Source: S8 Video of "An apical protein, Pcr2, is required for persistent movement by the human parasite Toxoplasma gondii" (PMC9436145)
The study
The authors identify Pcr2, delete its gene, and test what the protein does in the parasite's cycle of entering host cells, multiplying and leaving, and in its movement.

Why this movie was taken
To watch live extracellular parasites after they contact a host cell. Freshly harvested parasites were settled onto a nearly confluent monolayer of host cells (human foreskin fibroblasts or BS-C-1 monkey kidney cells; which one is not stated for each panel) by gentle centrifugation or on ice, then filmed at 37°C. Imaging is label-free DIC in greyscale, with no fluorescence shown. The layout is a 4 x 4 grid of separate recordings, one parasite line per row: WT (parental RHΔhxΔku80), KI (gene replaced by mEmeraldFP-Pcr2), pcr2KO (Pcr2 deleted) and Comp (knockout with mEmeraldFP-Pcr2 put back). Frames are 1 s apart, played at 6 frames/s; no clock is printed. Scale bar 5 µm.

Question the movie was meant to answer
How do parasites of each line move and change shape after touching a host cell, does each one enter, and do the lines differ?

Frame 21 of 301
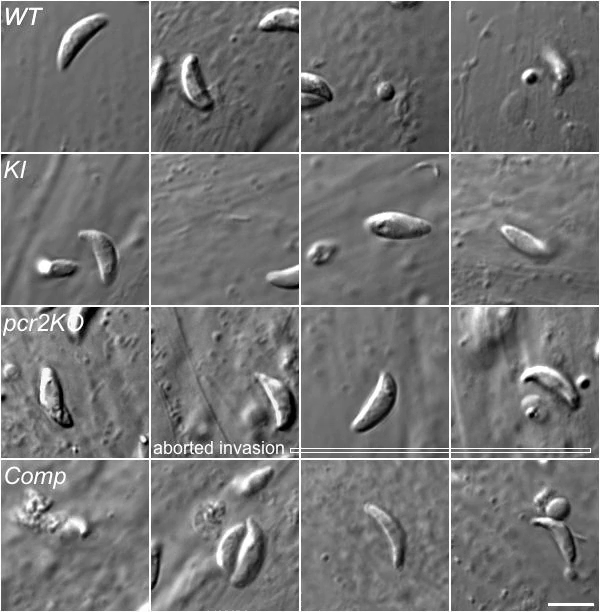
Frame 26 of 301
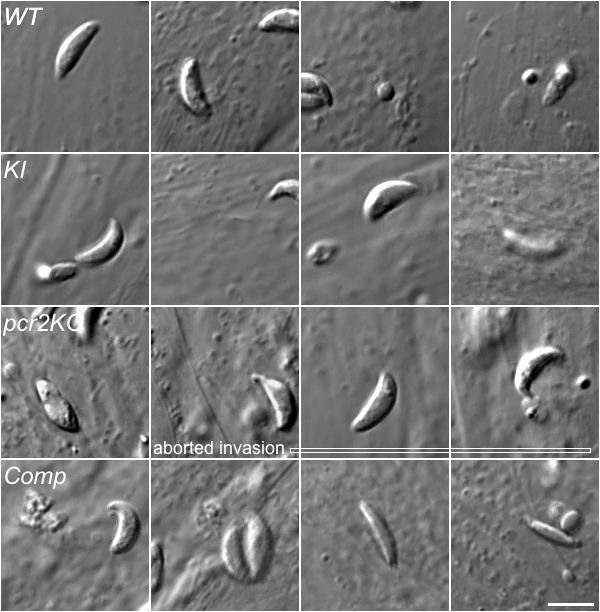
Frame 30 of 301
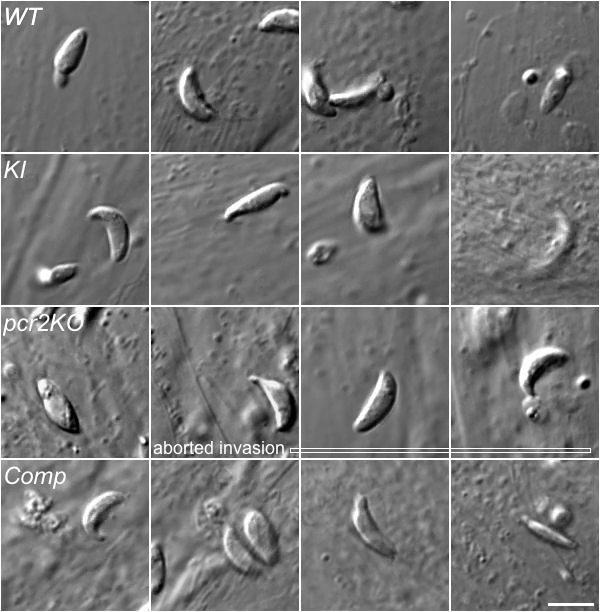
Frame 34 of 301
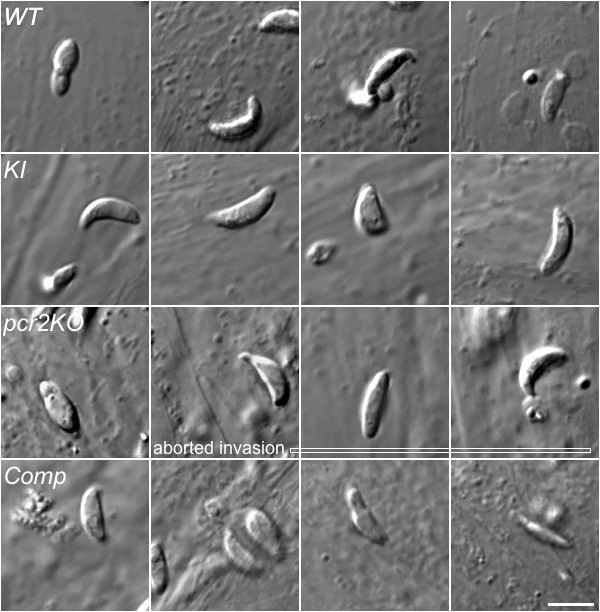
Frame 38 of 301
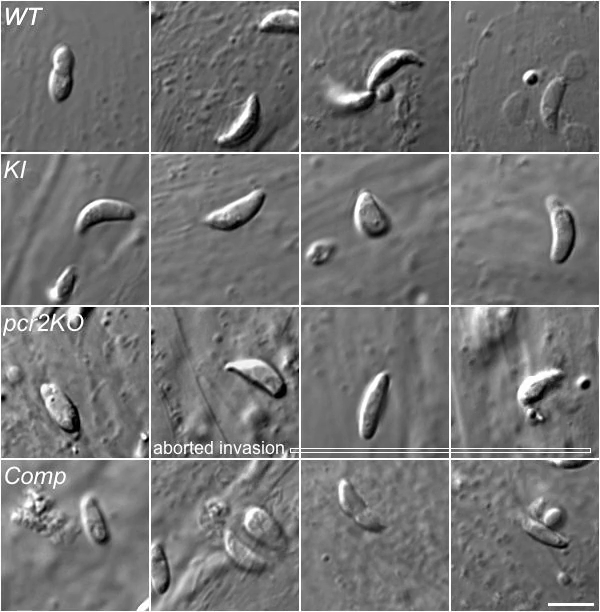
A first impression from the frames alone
Knockout entry has two phases: normal early pull, then a near stop with the rear still outside, then completion. Seen: the shoulder travels quickly to about frame 26, the rear cap then hardly shrinks from 34 to 44, and it fades by 57. WT and KI necks pass more steadily. Inference: the motor can start and later resume, so Pcr2 may affect continuity of force. The stall comes when most of the body is in, so resistance from a bulky organelle is also possible.

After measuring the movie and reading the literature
Mutant parasite's entry nearly stops before finishing
One Toxoplasma parasite lacking Pcr2 pulled most of its body into a host cell within seconds, then hung for about ten seconds with a small rear bulge still pinched off, longer than in any of six Pcr2-carrying parasites measured, one of which also slowed sharply, so a single case cannot be blamed on the missing gene.

Toxoplasma enters a cell by squeezing through a ring-like junction, so in DIC an entering parasite looks pinched: the front is inside and a rear cap shrinks as the body passes. Does the knockout parasite in panel 1 enter in two phases? What is missing comes first: there is one completed knockout entry, and no junction marker, nuclear marker or z-stack.

In this parasite the two phases are real. The cap falls from about 4 to 2.3 µm over frames 19-26, at roughly 0.3 µm/s, as in wild type. It creeps to 1.5 µm by frame 38, hardly changes until 48, and the pinch is gone by 50-53. Pixel change in the same strip also falls to its after-entry level at 43-47. Drift, focus and repeated frames do not explain it. The stop is a few seconds later than first described.

Against six Pcr2-carrying entries it is the slowest: 10 s for the cap to go from 2.2 to 1.6 µm, against 1.6-4.5 s. But readings were by eye and unblinded, and one control, knock-in 4, drops from 0.44 to 0.1 µm/s at a similar cap length. A Pcr2-tagged parasite in S1 also seems to hesitate, and in one complemented panel a bright rear persists to the end. Slowing is therefore not exclusive to the knockout.

The cause is untested. A bulky organelle fits poorly: a smooth oval resembling the nucleus passes the neck at about frames 24-28 and a dark granule at 31-33, before the plateau. That the motor resumes is not shown: the pinch vanishes with little movement of the rear end, as closure of the opening would also give.

The paper shows this same parasite in Fig 9C and boxes the frame matching 39 as completed, although the pinch lasts until about 49. The rear may already have been covered, so this is ambiguity, not error. The authors report that knockouts invade fitfully, with 17 of 27 attempts stalled or aborted, half the normal invasion and more pauses in Matrigel.

Elsewhere, actomyosin mutants start normally, stall about when the nucleus reaches the junction and then continue or abort, with a short pause even in wild type; myoA knockouts enter stop-and-go.

This is one real example of a known behaviour. Only the late position of the stall is left as new, and it rests on one parasite.

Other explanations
Probabilities overlap.
1) Ordinary variation at the end of entry, independent of Pcr2 (0.4). For: KI4 and, less, WT4 and WT1. Against: KI1, KI2 and Comp1 keep going at 0.2-0.4 µm/s.
2) Rear already covered by frame 34-39, the notch being a relaxing imprint (0.3). For: the authors box the frame matching 39 as completed. Against: the notch is sharp at 40-47 and goes only at 50-53. One-plane DIC cannot decide.
3) Nucleus or other bulky organelle jamming (0.1). For: the known stall site in actomyosin mutants. Against: a smooth oval resembling the nucleus (unlabelled) is behind the neck at 20-23, across it at 24-26 and in front by 28-31; a dark granule crosses at about 31-33, before the plateau.
4) Front blocked by a host structure (0.1): a hooked feature at the apical tip appears about frame 33 and fades by 54-58; nature unknown.
5) Drift, focus or repeated frames (<0.03): excluded by checks.

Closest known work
Nearest: PMC6893294 (opened at passages). Wild-type entry is fast, pauses briefly at about 1/3 in, then speeds up; act1, mlc1 and myoA mutants start normally, stall up to 8 min, then continue or abort, about when the nucleus reaches the junction. Same fast-stall-complete sequence; different genes; here the stall is later (about 3/4 in), shorter, and probably after the nucleus.
PMC3954763 (opened at passages): most myoA KO parasites enter 'in a spasmodic stop-and-go fashion', stalled seconds to minutes; controls smooth in 20-30 s. Same behaviour, different gene.
PMC9436145 (source, opened): fitful invasion and stalling in Δpcr2; this parasite counted simply as completed.
PMC5101828 (opened at passages): host membrane protrusions can bring ΔMyoA parasites in, so completion need not be motor-driven.
Left as new: only the late position of a stall in one Δpcr2 parasite that still completes.

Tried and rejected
Automatic mask and neck finding failed in textured panels and was not used. Axial kymographs show the slow late creep but not the neck alone; flank kymographs blur its end. Control KI1 was added on review and shows no slowing. KI3 was gridded (notch gone by about 54, no obvious plateau by eye) but tilts too steeply for cap lengths; WT3 bends and meets a neighbour (first crop missed it; redone); WT2 enters steeply; none of these three was digitised. A clear late speed-up was looked for and not established: only a small rise in pixel change at 48-55. Searches on vacuole closure gave no clearly matching paper, judged on titles and openings only.

